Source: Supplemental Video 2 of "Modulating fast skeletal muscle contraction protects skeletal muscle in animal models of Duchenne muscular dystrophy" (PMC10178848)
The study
The authors use EDG-5506, a small-molecule inhibitor of fast skeletal muscle myosin, to ask how contraction of fast fibres relates to muscle injury in Duchenne muscular dystrophy models, including dystrophin-lacking mdx mice.

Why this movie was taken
It is one of three videos cited with the ex vivo lumbrical muscle experiments. An isolated mdx mouse lumbrical muscle is mounted horizontally to a force transducer at 25°C, with sarcomere length set to 2.5 µm. The injury protocol uses 1-s electrical stimuli at 125 Hz; the paper describes 12 contractions, 1 min apart. Muscles were incubated for 1 h with or without EDG-5506 beforehand; the caption does not say which condition or dose this video shows. Single panel, camera (Nikon D750) view; no fluorescent marker is indicated, and the reddish patch at the lower edge is not explained. Scale bar 200 µm. No clock is printed; frame interval and playback speed are unknown.

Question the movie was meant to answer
Does the appearance of the muscle and its fibres change over repeated contractions, and if so, where and when?

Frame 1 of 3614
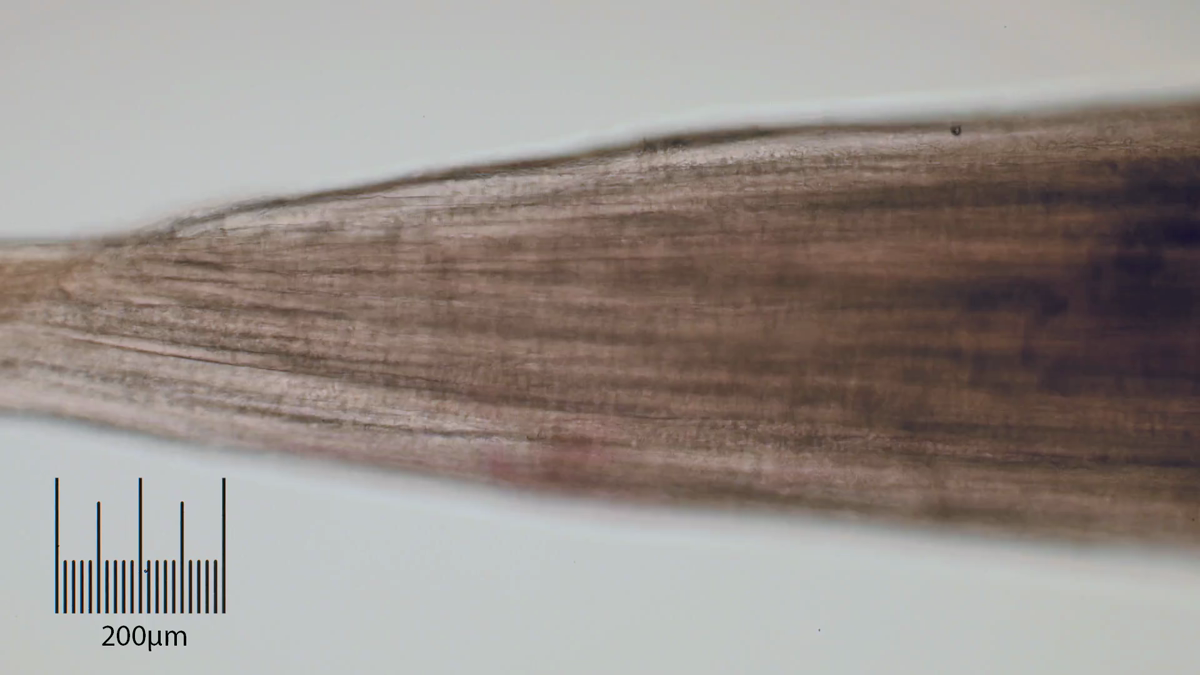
This lumbrical, a small, mostly fast-fibred foot muscle, is probably at rest, held taut between its attachments before the first tetanus. Its fibres run straight and nearly parallel, converging where the belly narrows into what is probably tendon, through which they pull on the transducer. At 125 Hz, stimulation should make each fibre release calcium from its sarcoplasmic reticulum, letting fast myosin pull on actin almost without pause. In healthy muscle, dystrophin links the cytoskeleton through the sarcolemma to the matrix and spreads that stress sideways. These mdx fibres lack it, so in other work contraction makes the membrane fail and lets calcium in, and fibres can then over-shorten locally. The experiment asks whether repeated contraction does this here; EDG-5506, if present, would reduce the load from fast myosin, but the treatment is not stated.

For now no fibre shows an obvious break, a kinked course or a dense contracted knot, and fine longitudinal borders can be followed through the tapering end. The belly darkens away from the tendon, probably because more stacked fibres absorb and scatter transmitted light, so this opacity is the baseline rather than evidence of injury. Small membrane tears would not be visible, and one still frame cannot prove the muscle is inactive.

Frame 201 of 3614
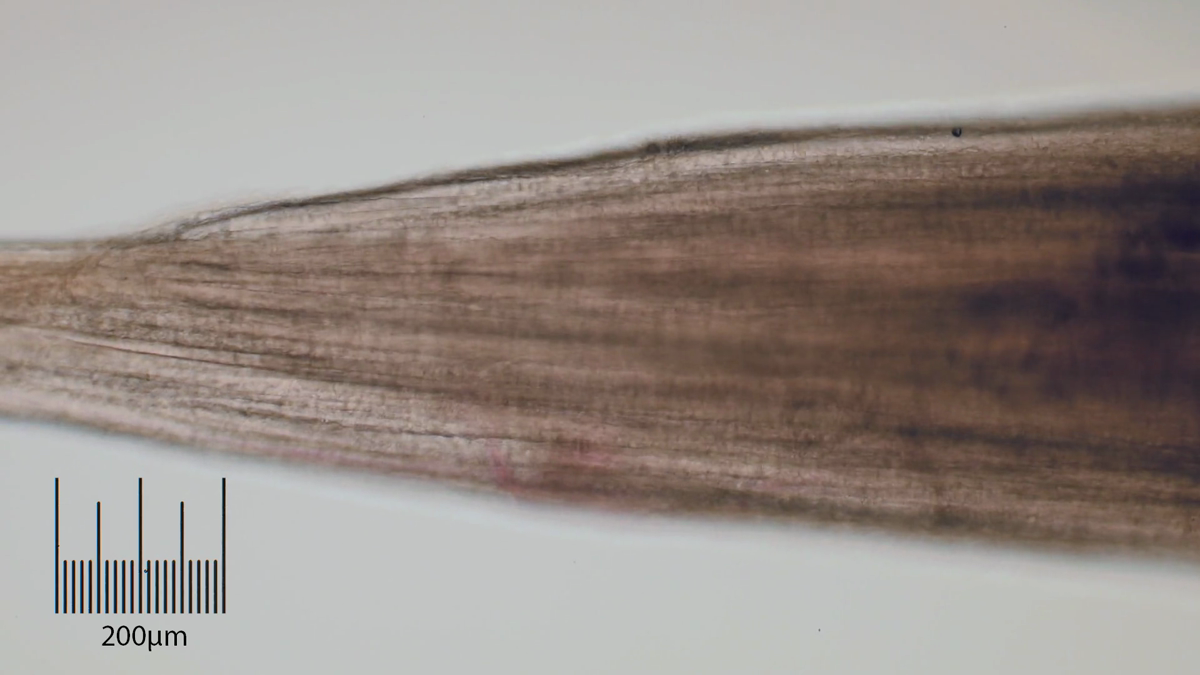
The muscle rests until at least frame 176 and then contracts, caught in full tetanus at frame 183 and already relaxing by frame 190. At the peak the fibres shorten and thicken: the belly near this end broadens by about 30 µm (6%), its lower margin pushes out by almost 40 µm, the fibre ends are drawn roughly 15 µm away from the tendon, and two landmarks along the lower margin come about 5% closer.

Both ends are held, so myosin can shorten the fibres only by stretching tendon and other elastic parts in series. In other work, sarcomeres of a whole mouse muscle held at fixed length also shortened by 3.5-11% on activation, except when strongly stretched (PMC7235410). Some roll of the belly probably adds to the movement here.

By frame 201 the belly still lies 5-9 µm to one side of its starting line, while the tendon end is nearly back, so relaxed tissue is probably still recoiling or has settled along a new line of pull. No fibre has visibly torn, kinked or clotted into a dense knot. The reddish patch now resolves into fine streaks, perhaps blood left in a small vessel.

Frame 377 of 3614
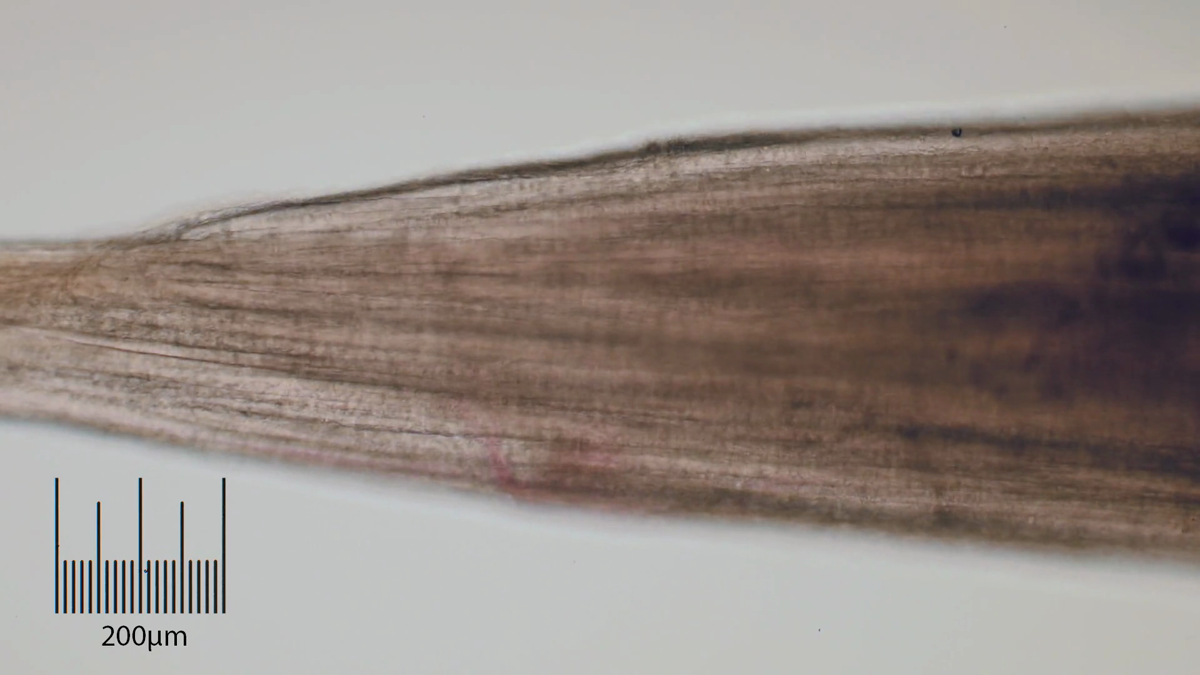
The muscle contracts a second time after holding still until at least frame 358. Frame 365 catches the tetanus, and by frame 372 it is over. The belly again broadens, by about 28 µm (6%), the lower margin moves out by about 34 µm and the fibre ends are pulled away from the tendon, so each fibre is still taking up calcium-driven load and passing it on.

About 5 µm of the first sideways displacement was still there at frame 358, after a full rest. It is therefore a new resting position, probably slack taken up in tendon, connective tissue or mount by the first pull. The second tetanus adds much less: by frame 377 the lower margin is only about 4 µm beyond where it started and still recoiling.

The two tetani lie about 180 frames apart. If that is the described minute, a 1-s stimulus lasts about three frames, which fits how briefly the contracted state appears. The fibres run straight and unbroken both at the peak and afterwards, without dense knots, though membrane leaks would be invisible.

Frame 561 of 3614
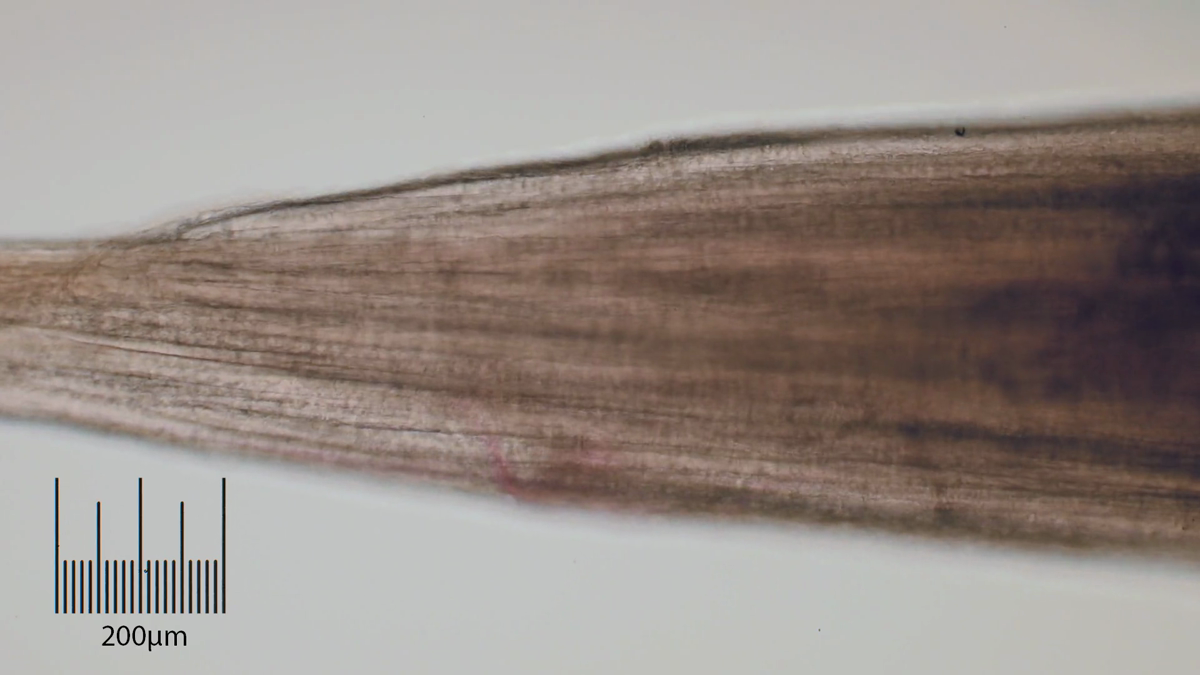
The muscle makes its third contraction after resting until at least frame 540. Frame 547 probably catches it late, already relaxing, because the lower margin is only about 9 µm out of place; by frame 561 about 2 µm of that remains. The smaller movement therefore says when the frame fell in the tetanus and nothing about weaker fibres. The three contractions come roughly 180 frames apart, as scheduled stimuli would.

The dark speck on the upper margin first moves slightly toward the tendon and then sits 2-3 µm beyond its earlier resting place by frame 561, while the tendon junction barely moves. Relaxed fibres and connective tissue are probably still recoiling, so this is not yet evidence that the tendon-side segments have lengthened.

The opaque patches deep in the belly change outline and lose some mottling, as stacked fibres would if they came to rest at a slightly different depth. The fibres stay straight, with no dense knot or break to suggest visible injury.

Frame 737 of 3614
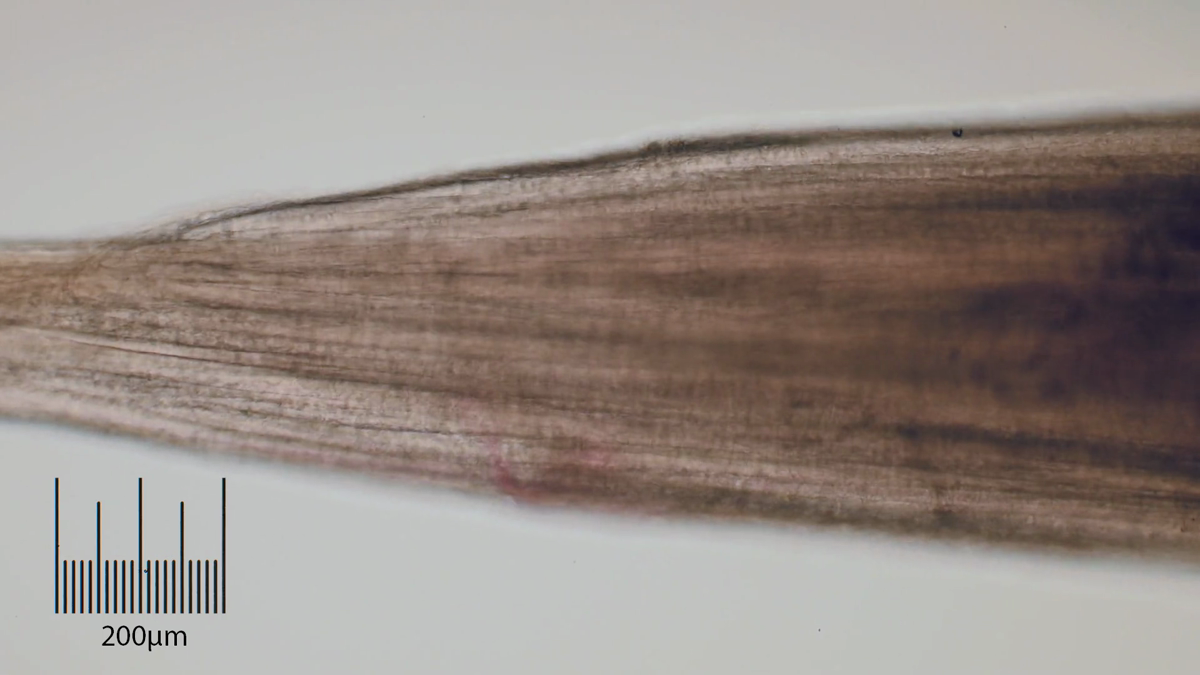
The muscle contracts a fourth time, on schedule, after resting until at least frame 722. Frame 729 again seems to catch the tail of the tetanus: the lower margin is about 6 µm out and back to within 4 µm by frame 737. The fibres are relaxed by then, and what remains is probably slow recoil of stretched tendon and matrix.

During the preceding rest the dark speck on the upper margin crept back from its frame 561 position by about 1 µm, and just after this tetanus it lies about 2 µm nearer the tendon than before it. These small offsets change sign from one contraction to the next. Steady yielding of tendon or weak sarcomeres should have added up in one direction, so variable resettling fits better.

The tendon-side fibres remain straight and continuous, without dense knots, so visible injury is still absent after four contractions.

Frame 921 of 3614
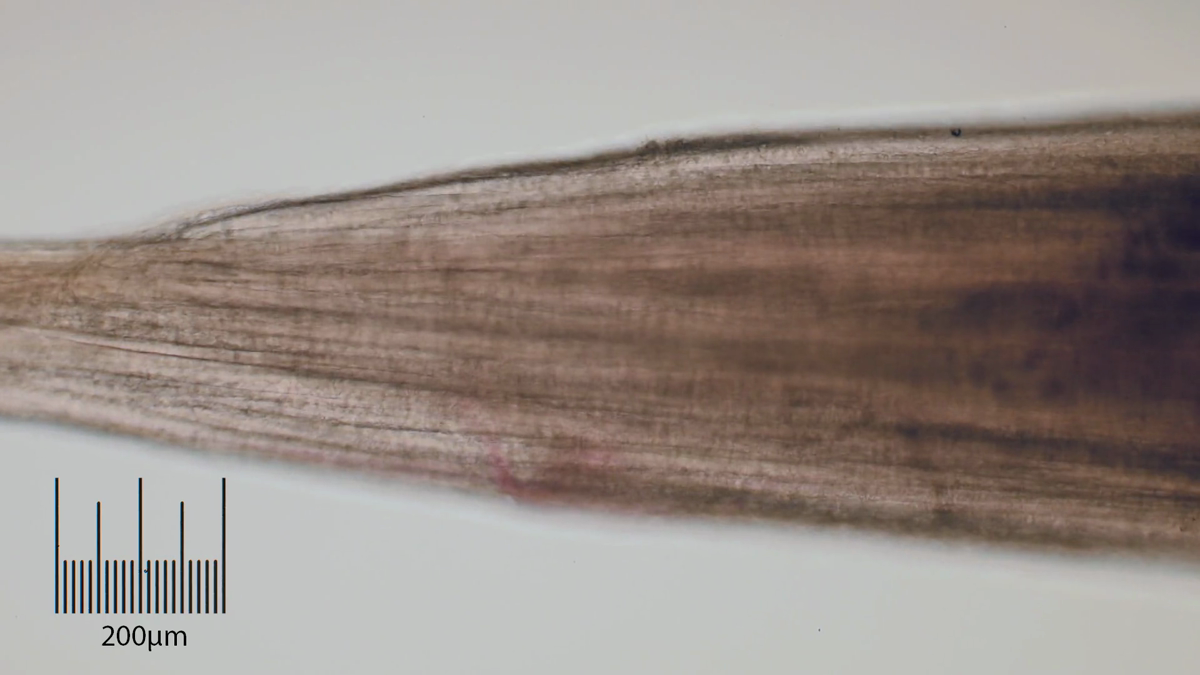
The muscle contracts strongly for a fifth time at frame 904 after lying still until at least frame 897. The belly broadens by about 26 µm (5%), the lower margin moves out by about 30 µm, and other fibre layers come into focus as the muscle thickens and lifts. By frame 911 it has relaxed, so it still generates force and lets go promptly.

At frame 921 the relaxed tissue is still recoiling: the lower margin lies about 3 µm out and the dark speck on the upper margin about 3 µm nearer the tendon. Fibre borders along the lower margin are sharper and the deep patch has a new outline, as expected if stacked fibres have not yet returned to their resting depth.

Before the tetanus a few small dark spots had become distinct in the deep belly, clearer at frame 897 than at frame 708. They could be fixed structures coming into focus or short dense stretches of fibre, and deserve watching. The superficial fibres have not broken, buckled or knotted. At this pace the recording would hold about 20 contractions, more than the 12 described.

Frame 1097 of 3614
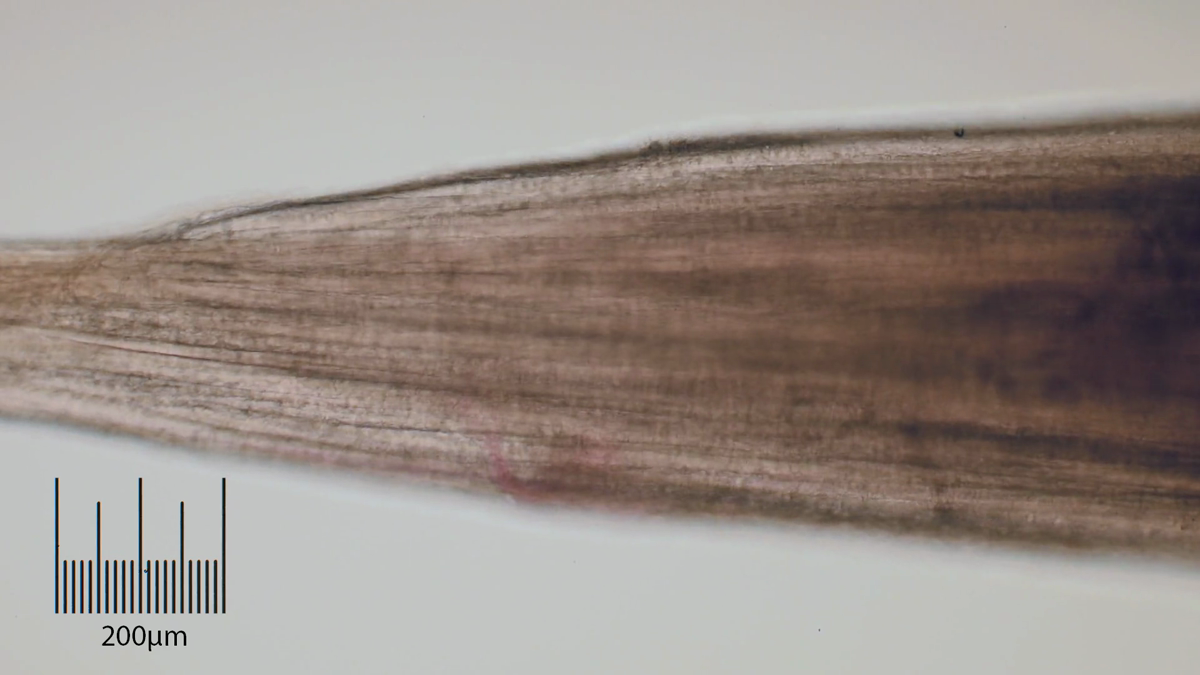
The muscle completes its recovery and then contracts for a sixth time at frame 1086. During the rest the dark speck on the upper margin drifts back about 3 µm, reaching its place before the fifth tetanus, and the lower margin returns too. The offset at frame 921 was therefore passive recoil in progress, in tendon, matrix and relaxed fibres, rather than a new length.

At the peak the belly broadens by about 26 µm (5%) and the lower margin moves out by about 30 µm, the same as in the fifth contraction. Relaxation is again complete enough by frame 1093 for the outline to look nearly resting, and by frame 1097 the lower margin is within 3 µm. The deep patch loses some mottling as the stacked fibres settle at a slightly different depth.

The tendon-side fibres stay straight and continuous, without knots or retracted ends. Contractile movement and visible structure have therefore held over these tetani, although membrane leak would not be seen.

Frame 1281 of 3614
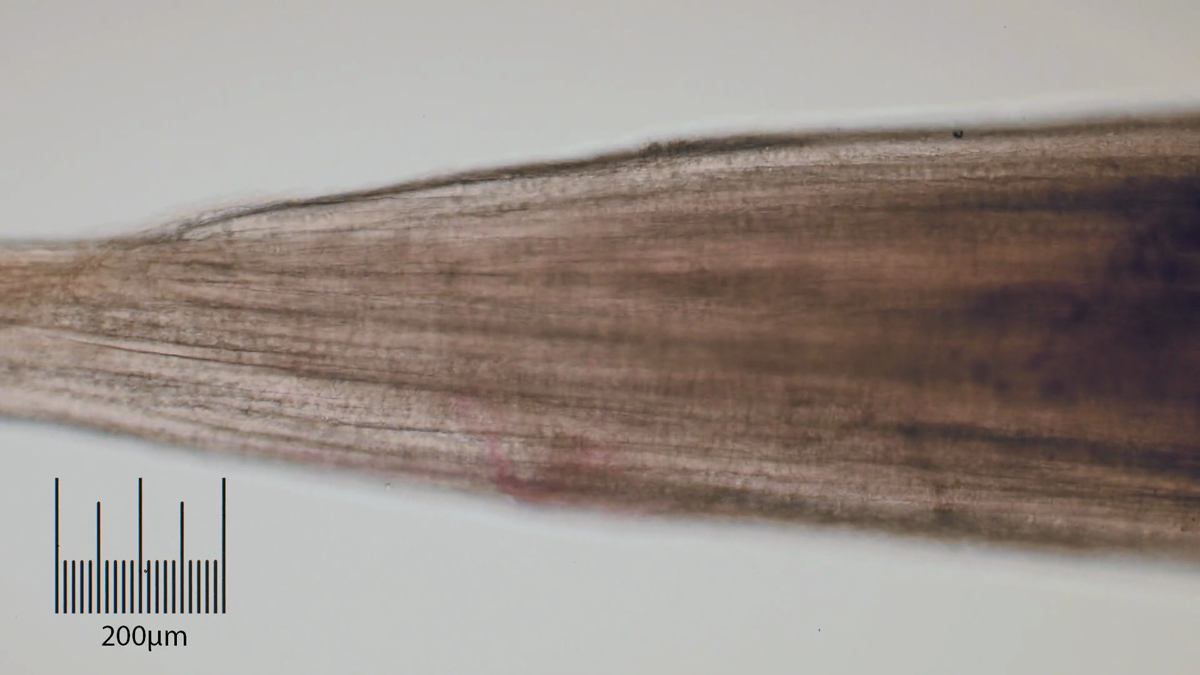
The muscle rests until at least frame 1261 and contracts for the seventh time at about frame 1268. That frame probably falls late in the tetanus, with the lower margin about 7 µm out; by frame 1281 it is within 3 µm. The same part-relaxed picture was seen at the third and fourth contractions, so it reflects timing and gives no sign that the fibres have weakened.

While at rest the muscle again returned to its position before the sixth tetanus, to within 2 µm. The steps seen just after each stimulus are thus mostly the early part of a slow elastic recovery. By frame 1281 the dark speck on the upper margin is 2-3 µm nearer the tendon than before, and the opaque patch has receded slightly along its upper edge.

Slight restacking or a change in depth fits this better than hypercontraction, which should leave dense, lasting knots in individual fibres. The fibres stay straight and continuous to the tendon, so no visible damage is accumulating here, though the rest of the belly lies out of view.

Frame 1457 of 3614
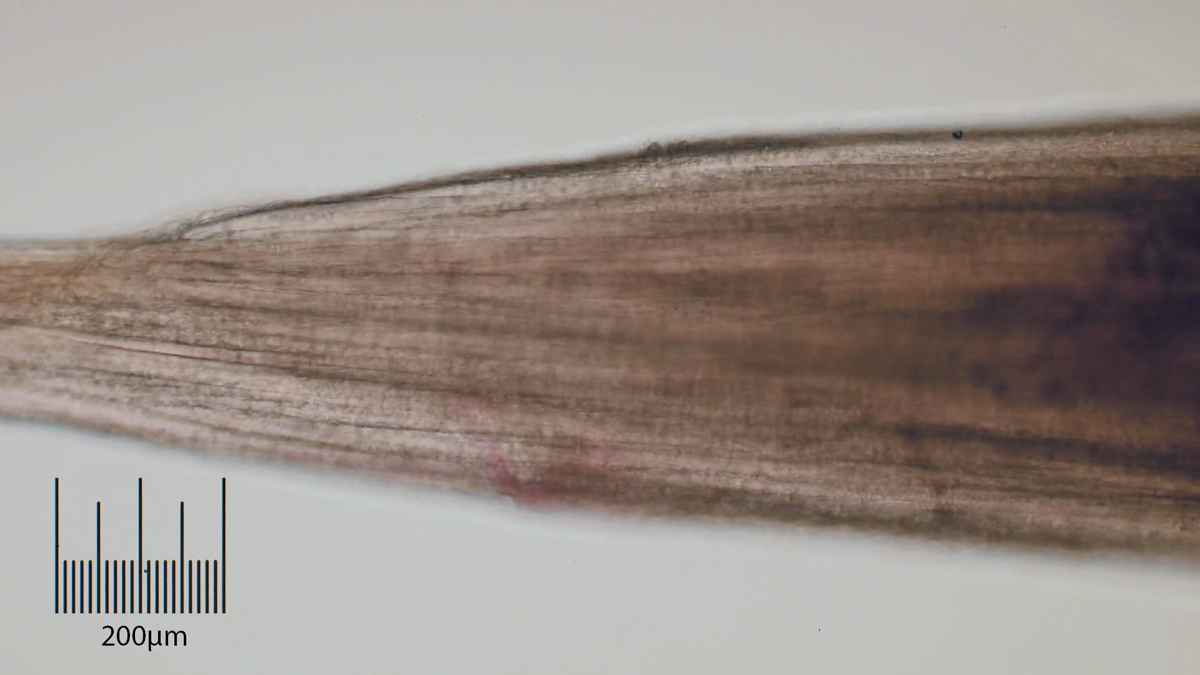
The muscle contracts for the eighth time, in full view at frame 1443, after resting until at least frame 1436. The belly broadens by about 25 µm (5%), the lower margin moves out by about 29 µm, and the fibre ends are drawn away from the tendon. The outline of the contracted muscle matches the earlier tetani closely, so the fibres still shorten as a group, with no segment visibly left behind or over-shortened at the surface.

By frame 1457 the muscle is relaxed and recoiling: the lower margin is still about 4 µm out, the opaque patch is softer, and fibre borders near the lower margin are sharper. The dark speck on the upper margin is 1-2 µm nearer the tendon. If weak sarcomeres here were over-stretching, or fibres were locking in contracture, such landmarks should fail to return during the rests, which has not happened.

The small dark spots in the deep belly stay in the same places. The superficial fibres remain straight and continuous, without knots or retracted ends. This end shows no visible injury, which could reflect reduced fast-myosin load, damage too fine to see, or damage elsewhere.

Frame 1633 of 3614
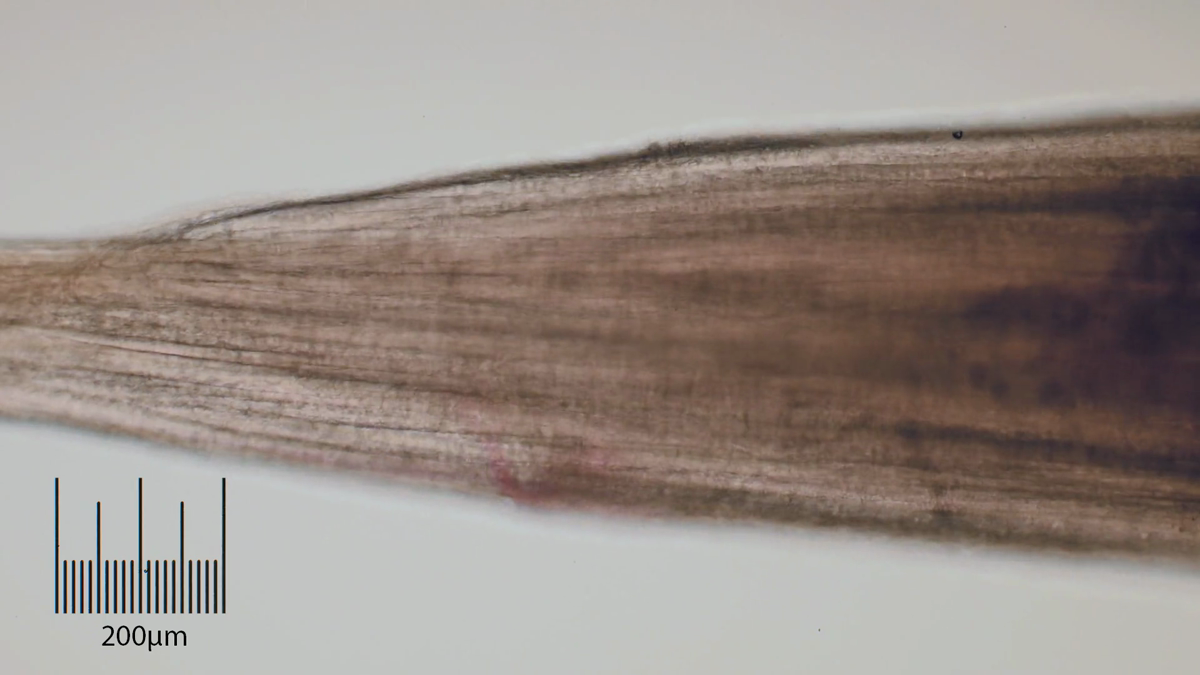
The muscle contracts for the ninth time at frame 1625 after resting until at least frame 1618. The belly broadens by about 26 µm (5%) and the lower margin moves out by about 28 µm, so the contraction is almost as large as the fifth. By frame 1633 it has relaxed, with the lower margin still about 5 µm out and the dark speck on the upper margin about 2 µm nearer the tendon.

The upper edge of the opaque patch clears slightly and its tip becomes more rounded, probably because stacked fibres have not yet recoiled to their resting depth.

A few small dark spots below the patch deserve attention, because locally over-shortened fibres can look dense. They were there before this tetanus and stay in nearly the same place without clearly growing, so this contraction gives no sign that new knots formed. What they are is unclear. The superficial fibres are straight and continuous both at the peak and afterwards. If the described 12 tetani are all shown, contractions should stop near frame 2165; continuing past that would show a longer protocol.

